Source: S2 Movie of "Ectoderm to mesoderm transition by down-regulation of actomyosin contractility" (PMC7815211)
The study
The authors compare ectoderm and mesoderm from early Xenopus gastrulae, as single dissociated cells, small groups and tissue explants, and test what the regulation of actomyosin contractility does to their shape, adhesion and movement.

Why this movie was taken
It is part of the basic description of unmanipulated single cells; a companion movie films an ectoderm cell. Mesoderm cells were dissociated from the embryo, plated on glass coated with a low level of fibronectin, and imaged live by spinning disc confocal microscopy (60× objective). Red is membrane-Cherry, which outlines the cell; green is paxillin-YFP, a marker of cell-matrix adhesive structures. There is a single panel showing the ventral plane, the cell surface closest to the glass. Parts of other cells are visible at the frame edges. One frame every 5 min; the printed clock runs from 00:05:00 to 00:50:00 (read as h:min:s). Scale bar 10 µm.

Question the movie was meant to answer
What shape does a mesoderm cell take on fibronectin, where are its paxillin-marked adhesive structures, and do the cell's outline, position and adhesions change over time?

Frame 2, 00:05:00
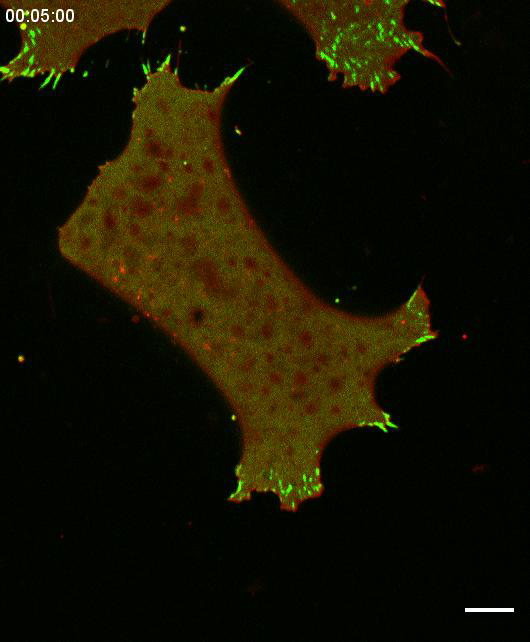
This mesoderm cell is spread and anchored to fibronectin at a few peripheral sites, with most of its ventral surface free of bright adhesions. In the gastrula, mesoderm crawls over a fibronectin-bearing matrix. Cells generally bind fibronectin through integrins, which recruit paxillin and other adaptors that link to actin. Actin polymerisation pushes the edge out, while myosin II loads the adhesions and pulls in unanchored edge. The movie asks how that balance shapes an unmanipulated cell, and whether its adhesions, outline and position persist.

The cell is elongated, nearly 100 µm long, and multipolar. Paxillin is concentrated in short streaks at its extremities: many in the broad lobe at one end, a few at the tips of two side protrusions nearby, and some at the pointed corners of the opposite end. Between these anchors the margin is smooth and concave with little paxillin, as expected if cortical tension draws free edge inward between fixed points. The diffuse paxillin across the body is probably a cytoplasmic pool, and the rounded areas excluding it are probably yolk platelets. One neighbouring lobe instead carries streaks across most of its visible surface, so adhesions in this preparation are not confined to cell edges.

The many-streaked lobe could be an advancing front, but one frame cannot separate protrusion from retraction or give a direction of travel.

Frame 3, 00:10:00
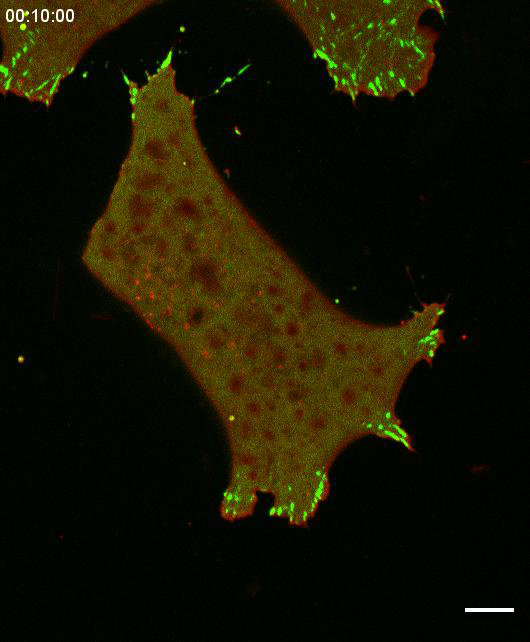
The cell is now clearly polarised. Its broad lobe and the nearer side protrusion push out by roughly 3-6 µm, while the opposite end gives up ground, so the many-streaked lobe is behaving as a front. Paxillin streaks now lie in the newly covered margin, and many of the earlier ones further back are gone. Adhesions at the front therefore turn over within 5 min, probably as actin-driven protrusion builds new contacts and older ones disassemble.

At the rear, one pointed corner has pulled back about 12 µm and left a paxillin-positive strand on the glass where its tip had been anchored. This anchor was probably stretched into a retraction fibre or torn off under contractile load, rather than fully disassembled first. With that anchor lost, the flank beside it straightens, which supports tension between fixed points. The paxillin-poor lateral corner also retracts, while the paxillin-rich rear tips hold, so the rear is letting go piecemeal.

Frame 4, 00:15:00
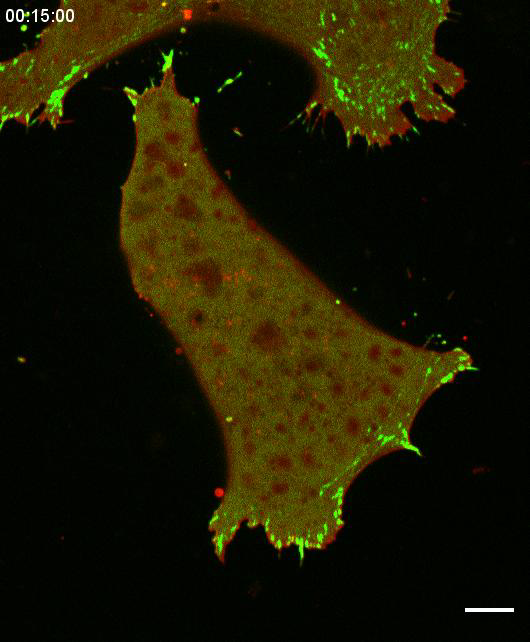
The cell keeps moving toward its broad lobe, and its rear lags mainly at the paxillin-marked tips. The lobe gains roughly 5 µm, and the base of its cleft moves forward by a similar distance, so the cleft widens but stays about as deep; paxillin streaks again lie near the new margin. The paxillin-poor lateral corner collapses inward by about 7 µm, leaving a much smoother flank, while the rear tips hold and the body between them draws back, stretching one anchor into a spike. This supports adhesion setting where tension can pull the edge in.

The farther side protrusion reorients: its outer tip extends while its rear-facing edge withdraws, leaving paxillin-positive remnants on the glass. The nearer one now ends in a thin spike, and fine paxillin streaks run from its base toward the lobe, parallel to the concave margin. They probably lie along a tensioned actin bundle, though actin is unlabelled.

The neighbouring lobes now appear continuous across an arched bridge with no membrane line dividing it, so they probably belong to one cell; one lobe advances about 8 µm, showing that mesoderm motility is not confined to the central cell.

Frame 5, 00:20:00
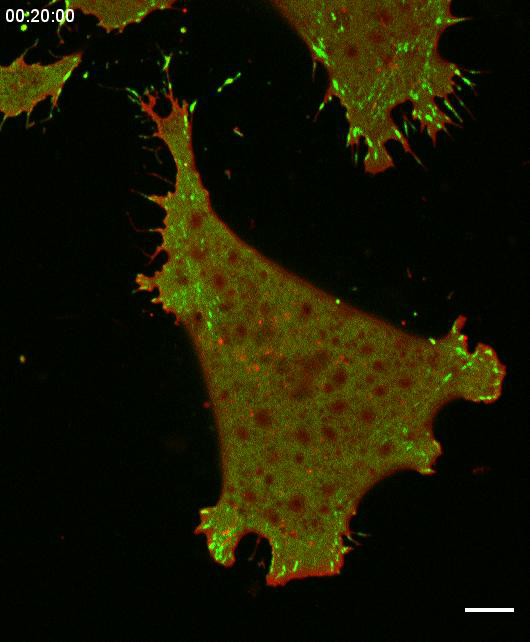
The cell is remodelling at both ends, with fast release at the rear and renewed protrusion at the front. Its rear narrows to a neck as both flanks draw in by roughly 5-7 µm. One flank leaves numerous thin fibres; the other stays smooth. The fibres are probably retraction fibres, implying that this paxillin-poor edge still had small attachments, or briefly gained some between frames. Paxillin streaks newly appear beneath the fibre-fringed flank, and former rear tips remain as strands on the glass.

At the front, the main lobe advances 6-7 µm behind a membrane-rich, paxillin-poor rim, with streaks just inside it. Protrusion has probably outrun adhesion assembly there. The cleft deepens because its base hardly moves while the lobe beside it goes on. The farther side protrusion broadens into a paxillin-edged lobe; the nearer one exchanges its spike for a blunt margin while its parallel streaks mostly disperse, consistent with relaxed local tension.

The neighbour collapses in the same interval: the bridge joining its lobes is pulled out of view, and its smaller lobe loses about 40% of its visible area and becomes fringed with fibres. Probably this is one cell withdrawing one side, so abrupt retraction is not unique to the central cell.

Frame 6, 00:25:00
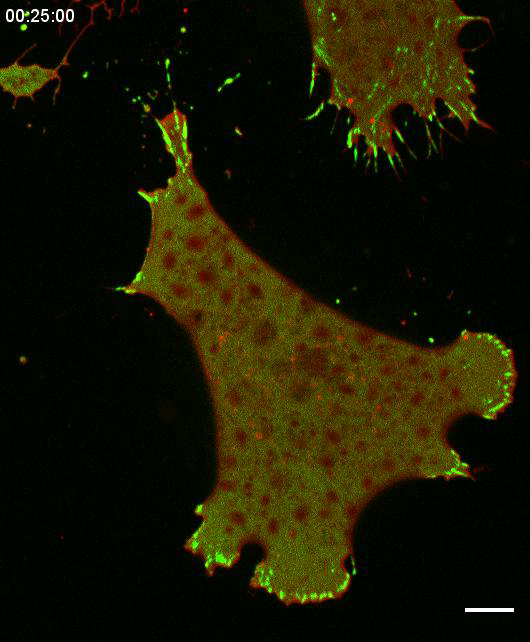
The cell is consolidating its front: paxillin has caught up with the edge. The main lobe's paxillin-poor rim is now bordered by closely spaced short streaks, even as it advances another 4-5 µm. The farther side protrusion rounds into a fan with a similar row, and its interior streaks almost vanish. New contacts are therefore assembling at the margin while older ones disassemble behind. The nearer side protrusion extends about 6 µm to a pointed, paxillin-rich tip, and the margin between it and the main lobe becomes a smooth arc.

The rear tip withdraws, shedding paxillin-positive remnants, and its remaining streaks become long and bold, probably under load. The adjacent flank, however, re-expands by about 3 µm. It loses its fibres and scattered streaks and now hangs as an arc between two paxillin-rich corners, so its earlier retraction was partly reversible.

The neighbour's smaller lobe shrinks to about a third of its area at 00:15 and hangs on only by a thin membrane strand, beside branched threads where adjacent cytoplasm has withdrawn. These are probably retraction fibres, and the lobe is probably becoming a cytoplasm-filled remnant left by its parent, although the body out of view could still hold it.

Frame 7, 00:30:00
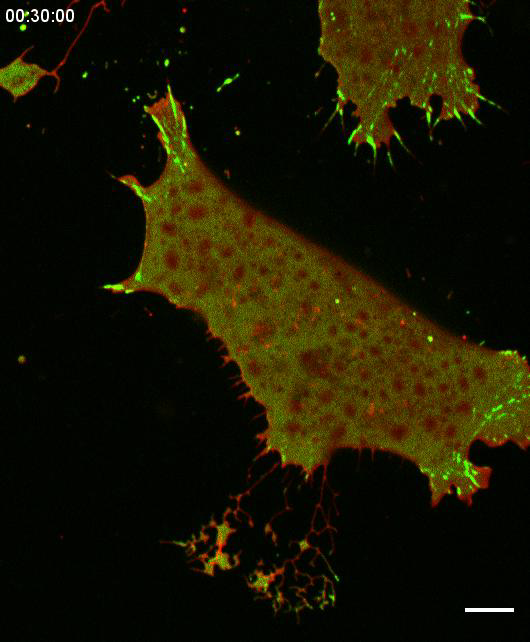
The cell abandons its former front and shifts protrusion to its side and rear. Within 5 min the main lobe and its smaller partner withdraw by nearly 30 µm, far faster than they had advanced, and the flank running from them toward the rear pulls in with a fringe of fibres. They leave branched membrane tethers with small cytoplasm-containing islands, some paxillin-positive, at the old adhesive rim. The body was therefore pulled away while parts of the rim stayed attached, probably by myosin-driven contraction overcoming short, peripheral adhesions. A dense paxillin row thus does not guarantee a lasting anchor, and my "front" was only temporary.

Both side protrusions now extend and broaden, with paxillin streaks behind their new margins. The flank between the farther one and the rear swells outward by up to 10 µm and flattens, probably taking up displaced cytoplasm. Two of the three rear tips re-extend by roughly 5-6 µm and the third holds, so the cell has reoriented rather than contracted everywhere.

The similar threads around the small neighbouring lobe now look more convincingly like retraction fibres.

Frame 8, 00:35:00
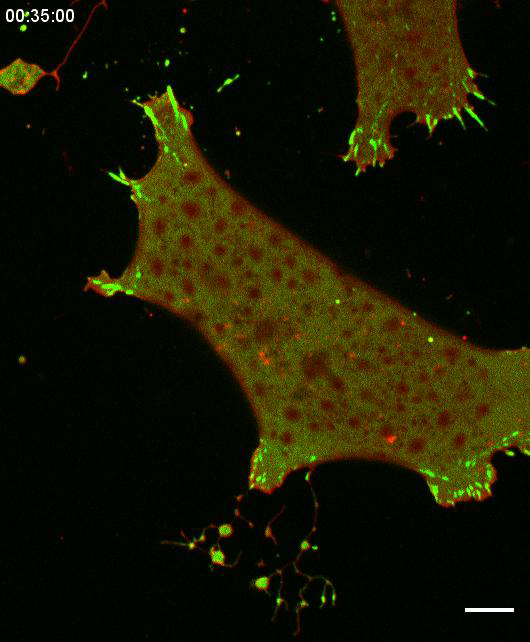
The cell is rebuilding adhesions and protrusions after the collapse, now pushing out at several separate corners. At the edge of the collapsed front, a compact new lobe extends by about 5 µm with fresh paxillin streaks, so that region was not shut down for long. The nearer side protrusion turns from jagged to a rounded fan with a row of short streaks just inside its margin; the farther one runs out of view, and its long interior streaks have gone. The rear tips hold, and one extends and widens by about 3-4 µm.

The spiky flank loses its fibres and becomes a smooth arc between the new lobe and a rear tip, probably because residual attachments released and cortical tension straightened the edge.

Most tethers to the abandoned material have broken or thinned, and its cytoplasm-containing islands round into beads, as membrane tension would favour once adhesion weakens.

The large neighbour also narrows while extending one paxillin-rich foot.

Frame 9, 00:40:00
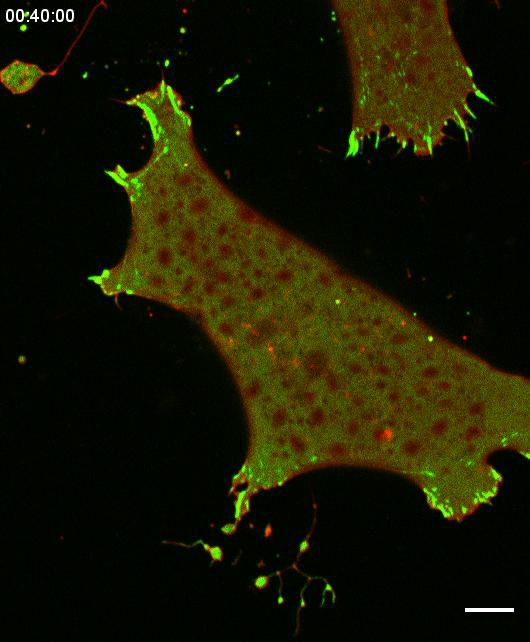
The cell now holds its ground at a few corners while its outline is reworked between them; nothing like a single front has formed. The nearer side protrusion spreads outward by about 3 µm, and its paxillin forms a dense band right at the margin as the interior streaks fade, so contacts again assemble at the edge and clear behind it. The farther protrusion narrows: its outer flank draws in by up to 6 µm, extending the long, paxillin-poor edge into a straighter line, probably under cortical tension.

The compact lobe at the collapsed front loses its rounded edge and sends out a narrow, gapped foot with bold paxillin streaks. That foot extends by about 5-6 µm along the course of a former tether until it touches the nearest abandoned bead, which stays in place but is drawn out of round. The cell is therefore returning to ground it had left, probably using attachments or membrane still there. The last long tether nearby has broken.

At the rear, one fan shrinks onto a paxillin-dense nub, while the other two tips hold.

The large neighbour fills its cleft with a serrated, paxillin-tipped margin, and its foot's streaks condense into one bold anchor.

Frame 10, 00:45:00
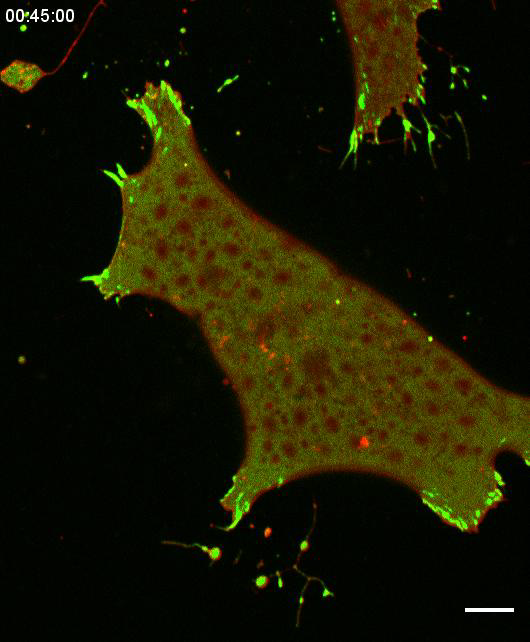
The central cell keeps its anchors while tension trims the free edge between them, whereas the large neighbour now collapses much as the central cell's front did. That neighbour's serrated margin withdraws by about 7 µm and its outer side by up to 15 µm, cutting its visible area by about a third. It leaves branched, paxillin-positive fibres and detached fragments where its bold streaks had sat, while its opposite corner anchor holds and paxillin streaks enlarge along the flank leading to it. Contraction has probably again outpaced adhesion disassembly on one side, leaving the surviving anchors to take more load.

In the central cell, the nearer side protrusion grows about 3 µm into an angular corner lined by paxillin. The frayed foot closes its gaps into a continuous, paxillin-streaked tip, so it was not simply failing. Its point now lies where the touched bead sat, and the bead is no longer distinct: the cell has probably merged with its own shed fragment, although the bead could have been pulled loose between frames. The long edge draws in by 3-4 µm near the farther protrusion. At the rear, the margin between the two lower tips swells outward by about 2 µm around persisting adhesions, so the former rear is now gaining ground.

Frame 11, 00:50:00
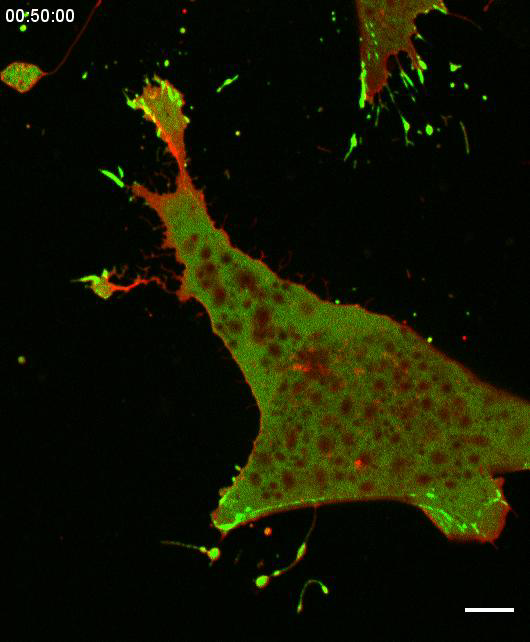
The former rear now collapses as the front did at 00:30, so its gain at 00:45 was short-lived. Its lower tip is stretched into a membrane tether ending in a paxillin-positive island, the corner there having moved inward about 15 µm. The middle tip has pulled off its paxillin streaks, which stay on the glass. Only the upper tip remains an adherent, paxillin-rich foot, joined to the body by a thin neck. The long flank on the other side also gives way, by up to 8 µm, and its soft margin becomes a sharp, wrinkled, fibre-fringed membrane. Contraction probably outpaced adhesion disassembly again, leaving membrane in excess. Across the body, diffuse paxillin rises while membrane signal falls, which the debris on the glass does not share; the body has probably thickened as it contracted.

Meanwhile, the opposite margin swells out by about 7 µm between its two feet, probably as displaced cytoplasm arrives, and a thin paxillin line appears along it. The angular foot advances past its streaks behind a paxillin-poor rim, and the cleft beside it fills.

The neighbour's corner anchor has now failed too, leaving paxillin behind, as expected if it was overloaded. Across 50 min, this mesoderm cell stays multipolar, with peripheral adhesions, but its polarity is changeable.

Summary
This mesoderm cell spreads on fibronectin by building short paxillin adhesions at its corners, while the margin between them is mostly paxillin-poor and smooth, probably drawn in by cortical tension. From 00:05 to 00:25 it extends its many-streaked lobe by about 1 µm/min; new contacts assemble at the edge, interior ones disappear and some rear corners retract. By 00:30 that front has collapsed nearly 30 µm within one frame interval, leaving tethers and cytoplasm-containing fragments, as the far flank swells and protrusion shifts to the sides and former rear. From 00:35 to 00:45 the cell rebuilds a foot at the collapsed front, which reaches one shed bead and probably merges with it, and holds several corners. By 00:50 most of the former rear has collapsed too, leaving one tip adherent through a thin neck. The large neighbour withdraws abruptly as well, losing the bridge between its lobes by 00:20 and another side from 00:45 to 00:50. Probably, slow actin-driven protrusion alternates with contraction that outpaces adhesion disassembly; neither actin nor myosin was imaged.

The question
The movie answers the descriptive question clearly for this cell. The cell is large, elongated and multipolar throughout (00:05 to 00:50); the ectoderm cell of the companion movie instead stays compact, with a footprint about 20 µm across, blebs and a paxillin arc inside its margin. The mesoderm cell's paxillin lies mainly in streaks near the margins of lobes and tips, with little in bright structures under the body (00:05, 00:40), although interior streaks appear for a time under a retracting flank (00:20) and one neighbouring lobe has many. Outline and adhesions change at every step, as 00:15, 00:30 and 00:50 show best, although some rear anchors persist for many frames. Position is only partly answered: the body shifts toward its side protrusions by very roughly 25-35 µm, but part leaves the view and much of this is reshaping. One cell, one ventral plane and 5 min intervals cannot establish typical behaviour, adhesion lifetimes or mechanism.

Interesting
1. Adhesion lifetime depends on place. In the advancing lobe only about 5-35% of paxillin-streak area overlaps streaks in the next frame; at the rear tips from 00:25 on it is about 75-85%, and a strand shed at 00:10 is still on the glass at 00:50. Being connected to the cell is therefore not enough for turnover; load, age or local signalling may decide. The difference is clear, the cause a guess. Photobleaching recovery and laser severing of single tips could test it.

2. Collapse is much faster than advance and recurs at different sites, in the central cell and its neighbour. Local contractile bursts could reset polarity, but weakened adhesion or light damage could contribute. I am confident of the asymmetry, not of the trigger. Fast imaging of RhoA activity and myosin, myosin inhibition and lower light doses would help.

3. Fine paxillin streaks run parallel to concave margins between feet at 00:15 and 00:50. They might mark adhesions along tensioned actin arcs. In U2OS cells on adhesive patterns, concave edges carry actin arcs with myosin II, yet such arcs also form without myosin IIA (PMC8391736), so shape alone does not show how tension arises. The alignment is visible; the tension is moderately likely. Actin labelling and laser cutting of the arc, measuring recoil, could test it.

